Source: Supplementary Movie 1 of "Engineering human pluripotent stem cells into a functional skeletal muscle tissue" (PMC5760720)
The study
The authors turn human embryonic and induced pluripotent stem cells into muscle progenitors, using the GSK3 inhibitor CHIR99021 and then doxycycline-inducible Pax7 (co-expressed with GFP). They sort and expand the GFP-positive cells, differentiate them in flat (2D) culture or in 3D gels, and test structure and function.

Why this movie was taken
It is part of the basic description of the 2D cultures. Progenitors were transduced with a lentivirus carrying the calcium sensor GCaMP6 (MHCK7-GCaMP6; brighter when calcium rises), then kept for 2 weeks as a monolayer in differentiation medium without doxycycline. Myotubes are filmed without stimulation and under electrical stimulation; the text gives 1 Hz and 20 Hz. Fluorescence is shown in greyscale. Text cards separate the sections; the first reads "Spontaneous contractions", naming what that section was recorded to examine. Whether every section is fluorescence, which stem cell line is shown, the frame interval and the scale are not stated; no clock or scale bar is visible in the first and last frames.

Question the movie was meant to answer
Do the myotubes move or change in calcium signal, without stimulation and at each stimulation rate, and if so where and with what timing?

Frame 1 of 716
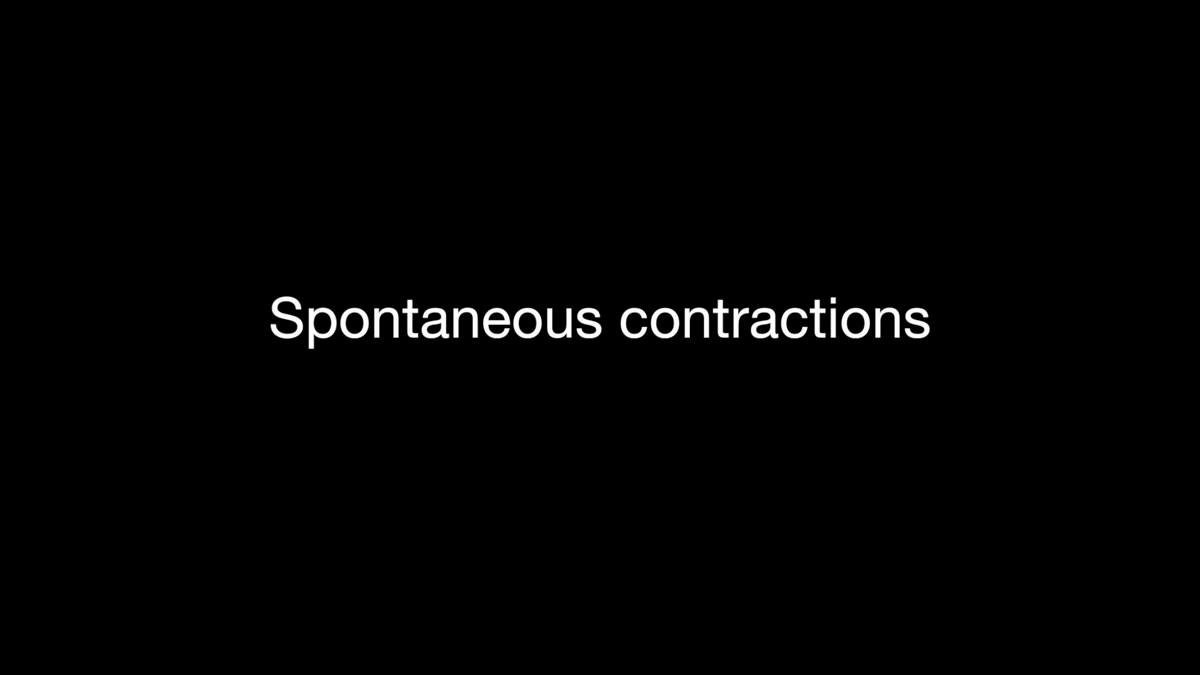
The system is a sheet of human myotubes, made when Pax7-induced progenitors from pluripotent stem cells leave the cell cycle and fuse into long multinucleated cells during two weeks in differentiation medium without doxycycline. In working skeletal muscle, an action potential spreads along the membrane, the voltage sensor Cav1.1 opens ryanodine receptors in the sarcoplasmic reticulum, and released calcium binds troponin so that myosin can pull on actin. SERCA pumps then clear the calcium and the cell relaxes. GCaMP6, driven by the muscle-selective MHCK7 promoter, should report that calcium mainly in differentiated cells, while movement reports the sarcomeres' mechanical output; the two need not go together in immature cells.

The first section asks whether myotubes fire and shorten with no stimulus. Cultured myotubes often do so in other work, probably because their immature membranes are unstable enough to depolarise unprompted. Later, 1 Hz pulses should leave time for separate twitches, whereas 20 Hz could make calcium transients and force fuse into a tetanus, if release and reuptake are mature enough.

No cell is visible yet: this frame holds only the card "Spontaneous contractions", which names what is being examined and is not evidence of it. The myotubes' resting calcium, alignment and activity remain unknown.

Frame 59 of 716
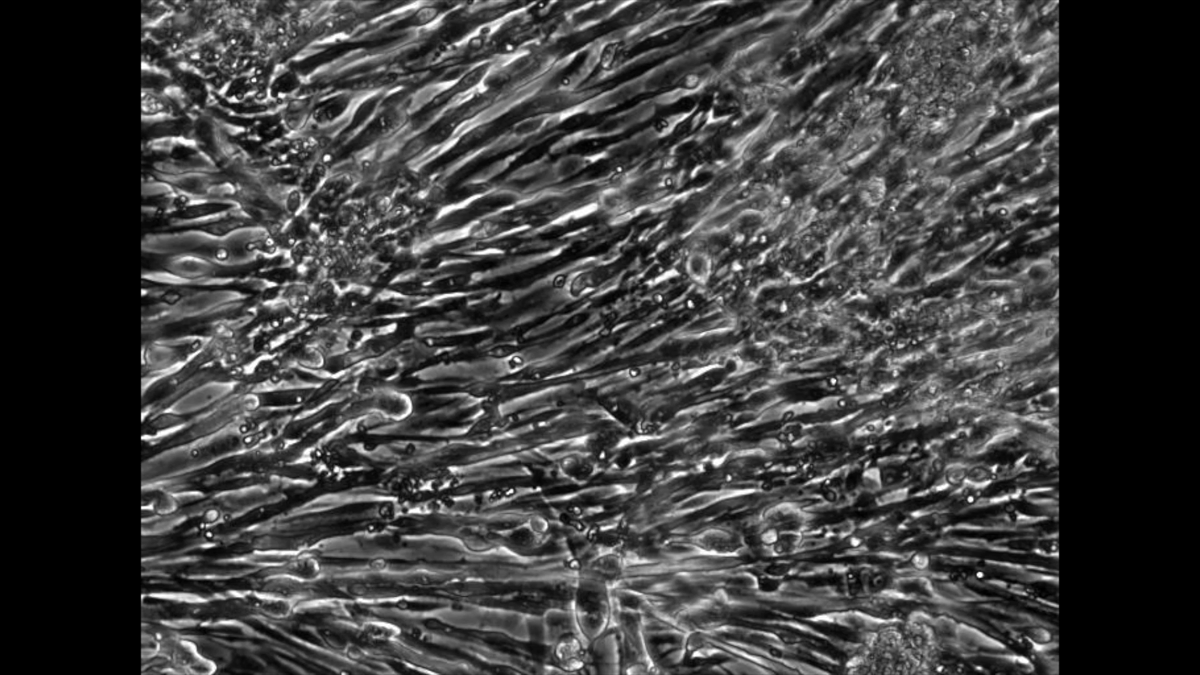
The progenitors have formed a dense sheet of long, spindle- to strap-shaped cells lying side by side, consistent with two weeks of differentiation and fusion, although nuclei and striations cannot be resolved well enough to prove that each one is a multinucleated myotube. Neighbours run parallel, but the shared direction shifts from oblique to nearly horizontal across the sheet. The cells probably aligned by crowding and contact with one another, since nothing in a flat culture is known here to impose one axis. Any shortening should therefore pull along local bundles and drag on attached neighbours.

Between the bundles lie granular patches with small round bodies, probably dead cells or debris, perhaps with unfused cells.

The contrast looks like phase contrast rather than GCaMP6 fluorescence, so this section can test movement but, contrary to my earlier framing, not firing directly. One view of the cells cannot yet show whether they contract.

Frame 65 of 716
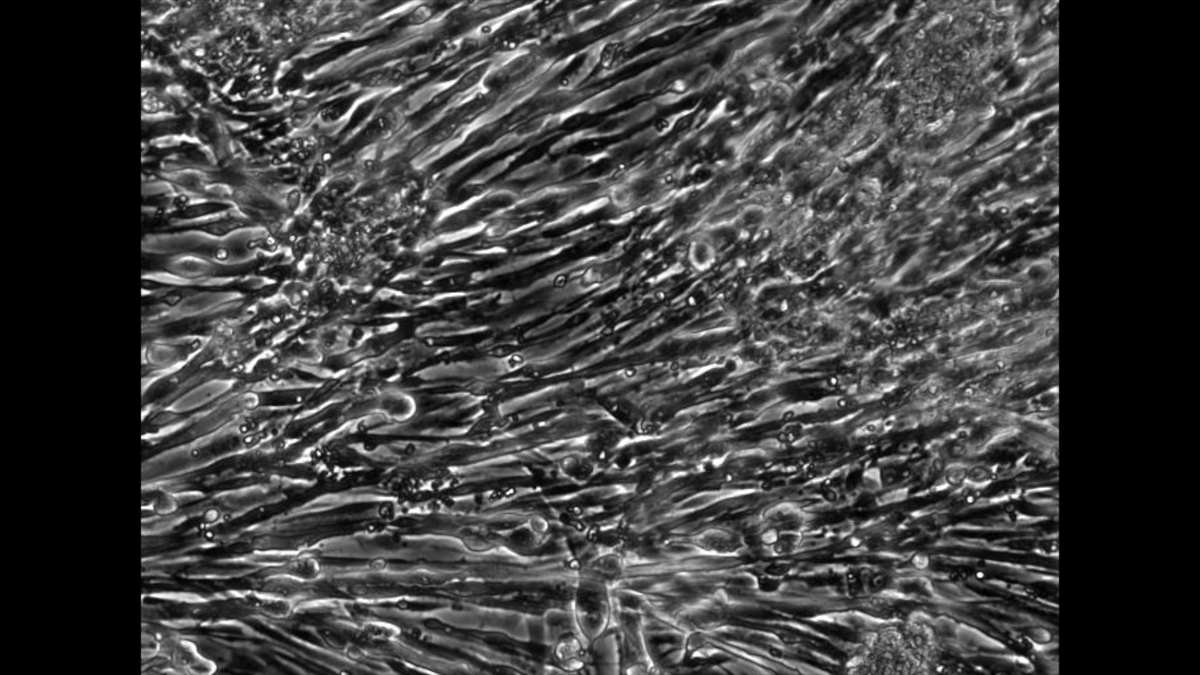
Myotubes across the oblique bundles have probably just contracted on their own. The sheet stays essentially still at first, then within one frame step roughly half of it is pulled a short way in one shared direction, along the bundles and toward their upper-right ends. The pull takes in the central bundles with their rounded and curved bodies, the bundles above them and the cells around the granular patch on the left; the cells beyond the right-hand granular region move less so far. All are still displaced at the end, so relaxation has not been seen.

The nearly horizontal bundles below stay put, which argues against stage drift. A pull this wide could come from many myotubes firing together, or from a few strong ones, perhaps partly outside the view, dragging a mechanically joined sheet with its passive cells and debris; movement alone cannot separate these. The rounded body also changes outline, perhaps by tilting or shifting in depth.

An abrupt onset fits a twitch better than slow crawling. Calcium-triggered myosin pulling on actin is the likely cause, but no calcium is measured here. Return of these structures would confirm relaxation.

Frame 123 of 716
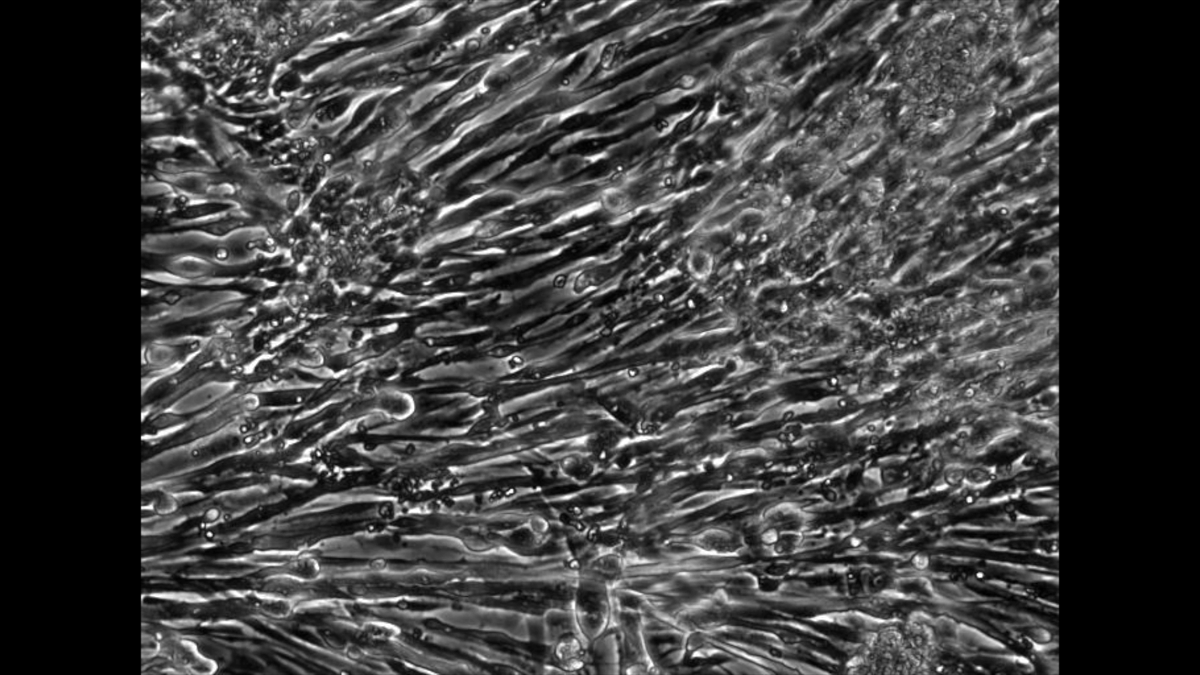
The spontaneously contracting myotubes first shorten further, then relax and the sheet recoils, which supports reading the earlier jump as a twitch rather than crawling or permanent rearrangement. Displacement grows until about frames 71 to 73. The cells beyond the granular region, which had moved little at 65, are drawn along late and end up moving more than twice as far as the central bundles, so that part is either recruited late or more loosely anchored. Most of the recoil is over by about frame 87, and a slight offset remains at 123.

Full displacement takes about 8 frames and its reversal somewhat longer, as expected if SERCA must lower calcium before cross-bridges detach, while stretched neighbours and adhesions supply the restoring pull. Neither calcium nor force is measured, so this is inference.

The nearly horizontal bundles mostly stay still, but their right-hand end shifts briefly along its own axis near 79 to 85, and a small group just above it shifts near 107 to 119. Such small separate movements suggest that weak local twitches continue while the large one subsides. The large contraction does not recur, so no rhythm can be judged.

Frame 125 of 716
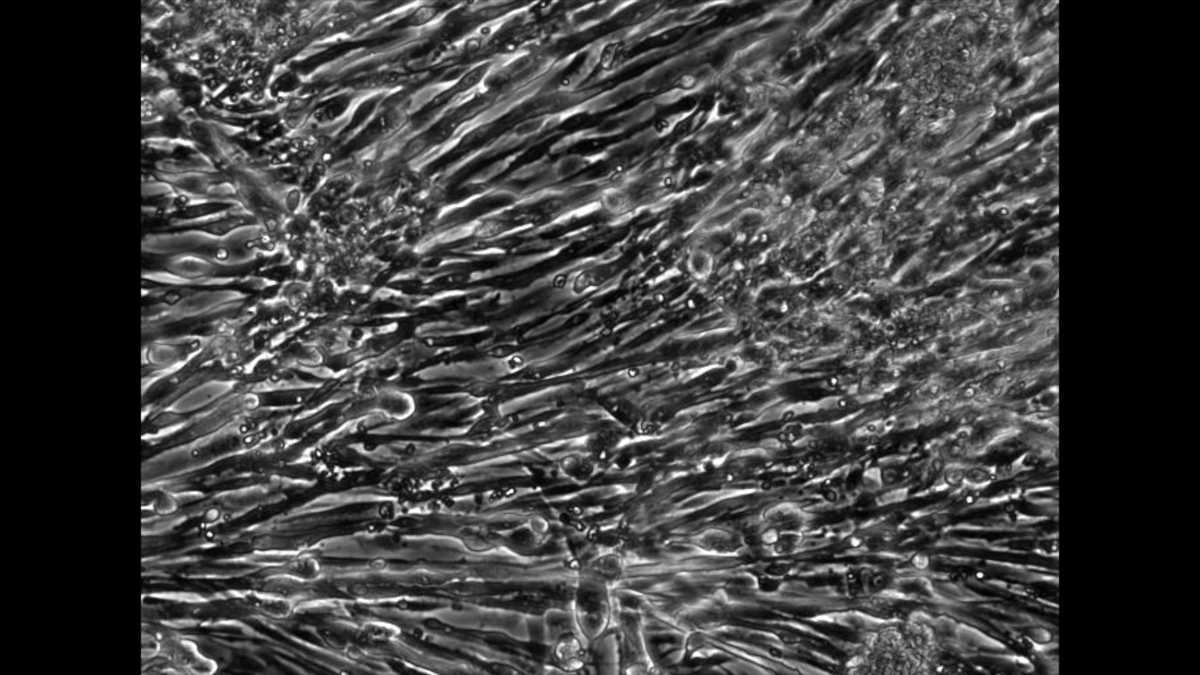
A second group of cells now appears to twitch on its own, in a different place and along a different axis from the first. A broad strap-like cell, probably a myotube, runs obliquely across its nearly horizontal neighbours into the granular patch on the left of the sheet. Within one frame step it becomes sharply outlined, its far end draws toward the patch, and nearby granular material shifts toward the strap. Convergence from both sides fits active shortening of this cell, and the sharper outline suggests that it thickens or lifts in depth. It remains changed at the end, so relaxation is not yet seen.

The small bodies on adjacent horizontal cells and the previously active central bundles barely move, so the two sites fire separately. Probably each myotube depolarises by itself; differentiated skeletal fibres generally lack the electrical coupling that synchronises heart muscle. The debris is most likely passive cargo, though a neighbour hidden beneath it could also pull.

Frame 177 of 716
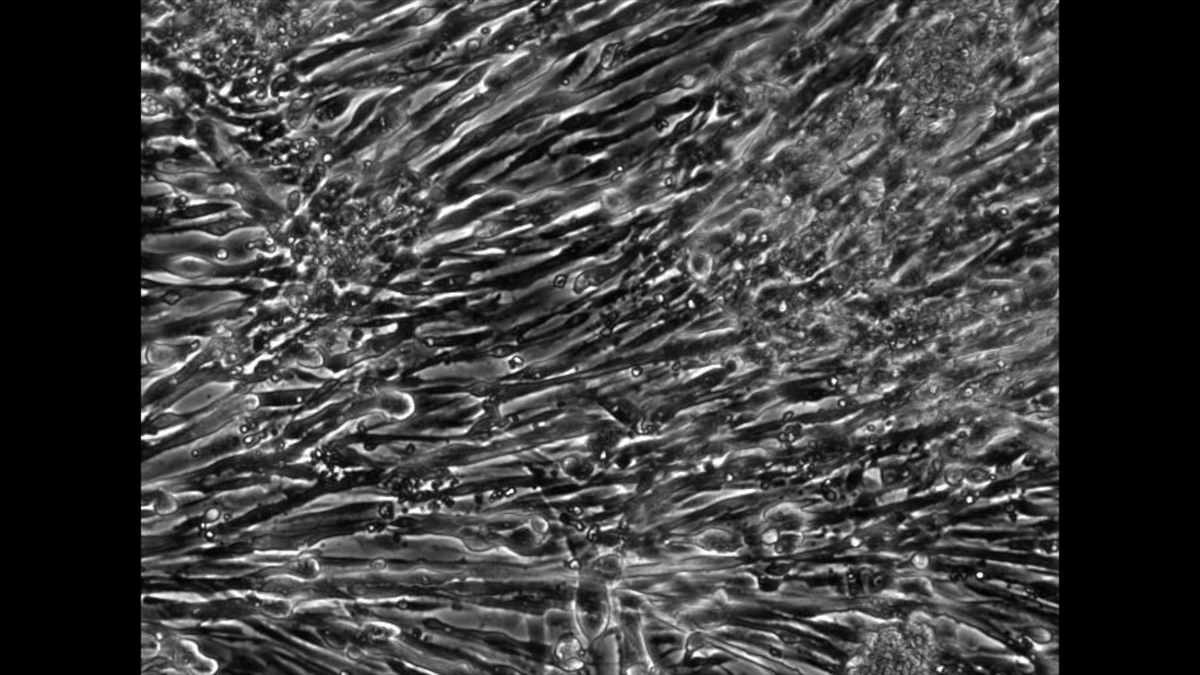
The second myotube group now relaxes, while a third group contracts elsewhere. The strap-like cell is still sharply outlined and drawn toward the granular patch at about frame 134; by 142 its ends and the granular material have moved most of the way back and its edges have softened, so it twitched rather than remodelled or detached.

A few frames after the strap shortened, from about frame 129, cells along the lower edge of the right-hand granular region draw together: bundles on one side slide toward it while material on the other slides in to meet them. This inward pull from both sides marks a shortening myotube or small bundle between them. It peaks near 137 to 139 and eases slowly, with a small offset left at the end.

In both groups the shortened state outlasts an abrupt onset. Sustained calcium or slow cross-bridge detachment could explain the hold, and immature sarcoplasmic reticulum with slow SERCA uptake is one possible cause, but no calcium is measured and the frame interval is unknown.

The wide first contraction does not recur and the nearly horizontal cells stay still. Local twitches starting at their own times favour independent firing over a shared rhythm.

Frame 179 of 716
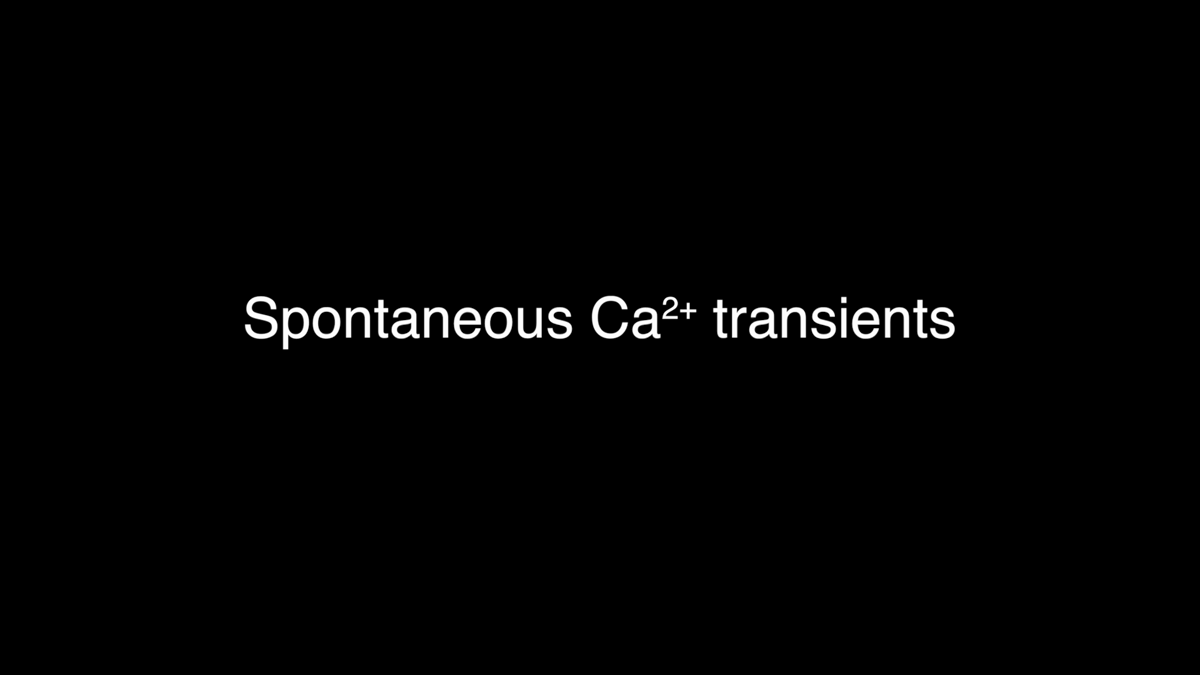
No myotube is in view now: the card "Spontaneous Ca²⁺ transients" ends the contraction section and moves the question from movement to the calcium signal that should drive it. The contraction section closes with one wide contraction that moved about half the sheet, two clear local ones, at the strap-like cell and below the right-hand granular region, and two faint local shifts near the right margin. None clearly repeats.

GCaMP6 should now report calcium in the myotubes themselves, which phase contrast could not do. If the same mechanism underlies both, unstimulated myotubes should brighten abruptly and dim more slowly as SERCA and the sensor's own slow calcium release set the decay. A flash filling a whole myotube at once would suit a propagated action potential; a slow travelling wave would point instead to calcium release spreading along the sarcoplasmic reticulum. Brightening of many neighbours together would suit the wide contraction and weaken independent firing; scattered flashes would suit the local ones.

The card names the test, not the result, and the next field may hold different cells.

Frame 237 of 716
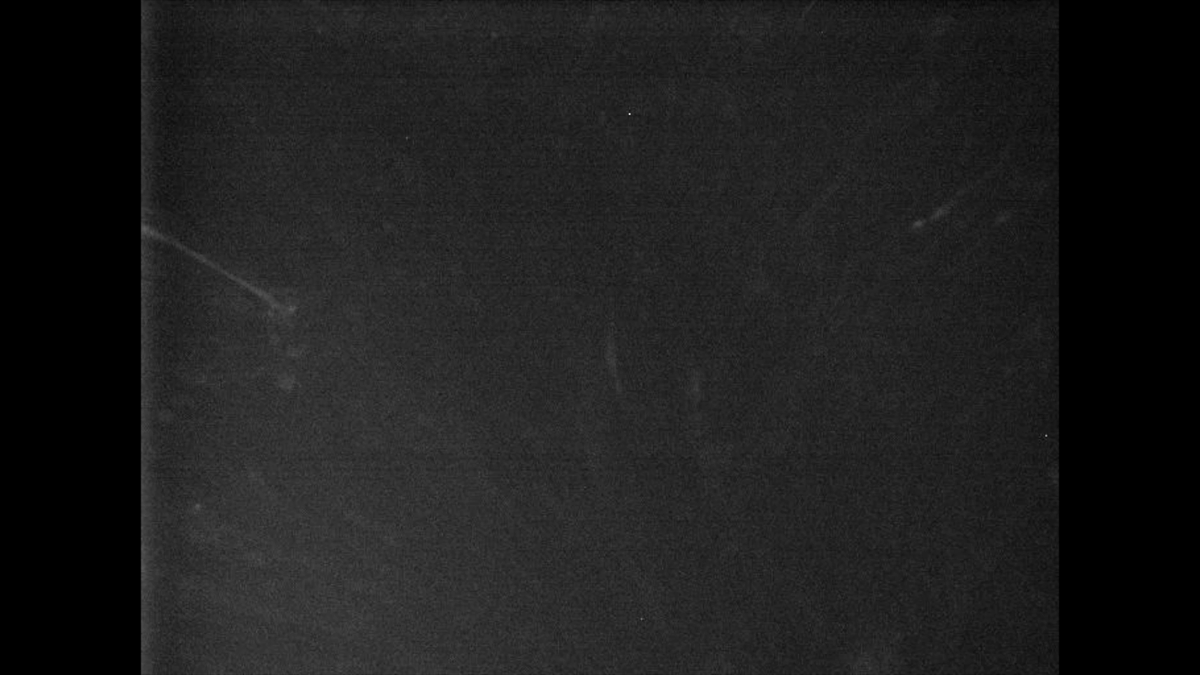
Most myotubes are probably at rest, with cytosolic calcium held low by SERCA and surface pumps so that GCaMP6 stays dim. This first fluorescence view is nearly dark, although darkness alone cannot separate resting cells from cells carrying little sensor, or gaps in the sheet.

A few structures stand out: a thin, straight process ending in a small brighter tip at the left margin, faint spots below it, two short streaks near the centre and a beaded streak at upper right. They may be slender myotubes, or parts of them, with more sensor or higher resting calcium. Some could be caught during a transient, or be dying cells that no longer control calcium. Leftover GFP from the Pax7 construct could also add a steady glow, though two weeks without doxycycline should have reduced it.

With only one view of the cells, no transient can be claimed. Brightening from this dim state would show calcium release; constant brightness would favour expression or residual GFP.

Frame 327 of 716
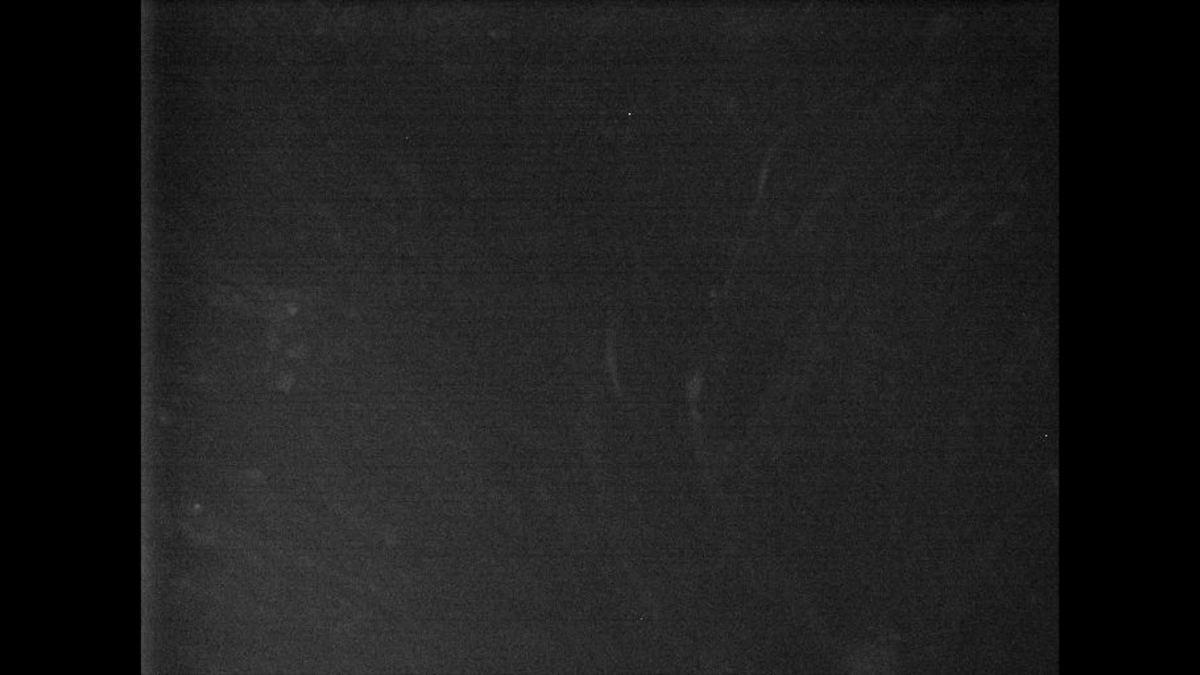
Individual myotubes are releasing and clearing calcium without stimulation, at different times. The thin process at the left margin fades along its whole visible length by about frame 249, so it was caught during a transient, while the spot at its tip stays lit and is probably a separate body. The beaded streak at upper right dims more gradually. Near the lower left, a short, thick cell flashes from about 295, peaks near 297 to 299 and is dim again by about 311. These scattered flashes support independent firing over sheet-wide coupling.

At least two cells fire repeatedly. The right-hand streak of the central pair rises from about 241, 269 and 319, the second time before it has fully cleared the first. A long slender cell above the centre lights along its length from about 285 and again from about 321. The unequal gaps in the streak argue against a steady pacemaker; repeated depolarisation and reuptake by SERCA are the likely cycle.

Two small bodies near the upper edge also flash once, one of them for some 35 frames, much longer than the myotubes. The left-hand central streak and the bodies below the process stay nearly constant, favouring steady sensor, residual GFP or damaged cells. The link to shortening is not resolved here.

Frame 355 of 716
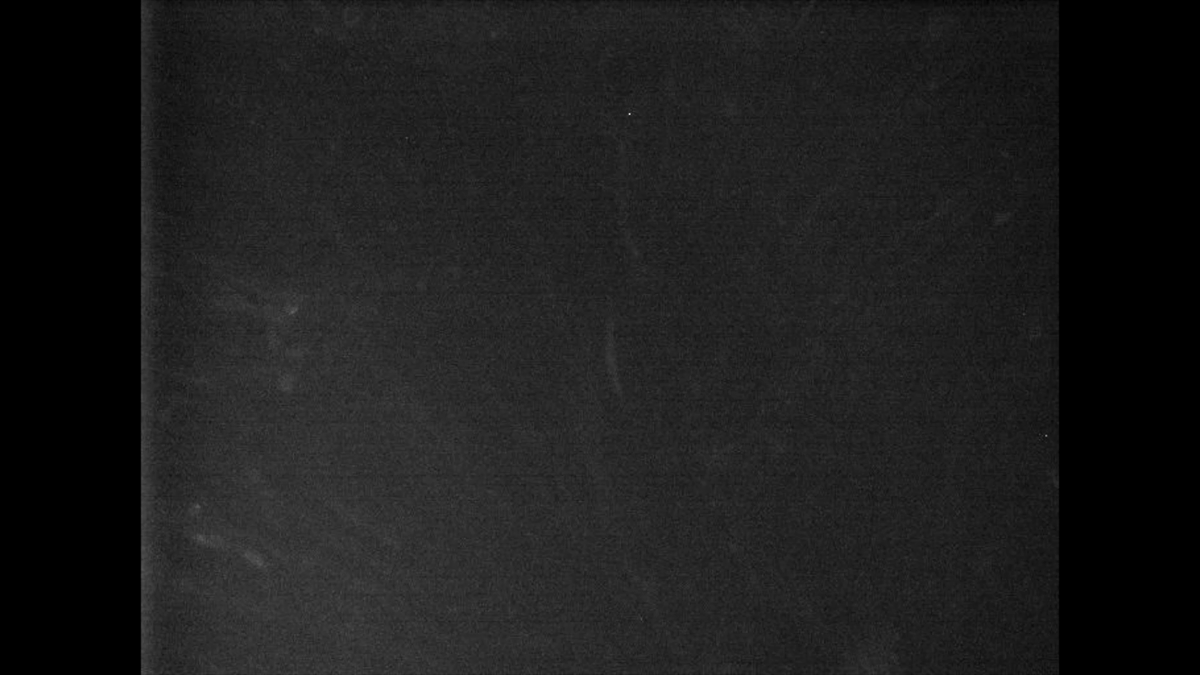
A myotube near the lower left goes through most of one spontaneous calcium transient. It is barely visible at frame 336, faint along its length at 341, brightest near 345, slightly dimmer at 350 and mostly faded by 355. Both ends brighten together and no front crosses the cell, which fits release triggered by a propagated action potential better than a slow wave, though a fast wave could pass between views. The slower fall probably combines SERCA reuptake with GCaMP6's own slow calcium release. This is the short, thick cell that flashed near frame 297, making it another repeat firer.

The other cells keep their own timing. The slender cell above the centre has dimmed by 332, the right-hand central streak fades by about 341 without firing again, and a faint, thin cell above the left-hand streak appears by 347 to 355. The left-hand streak and round bodies stay steady, so the changes are not a shift in illumination. Independent firing gains support.

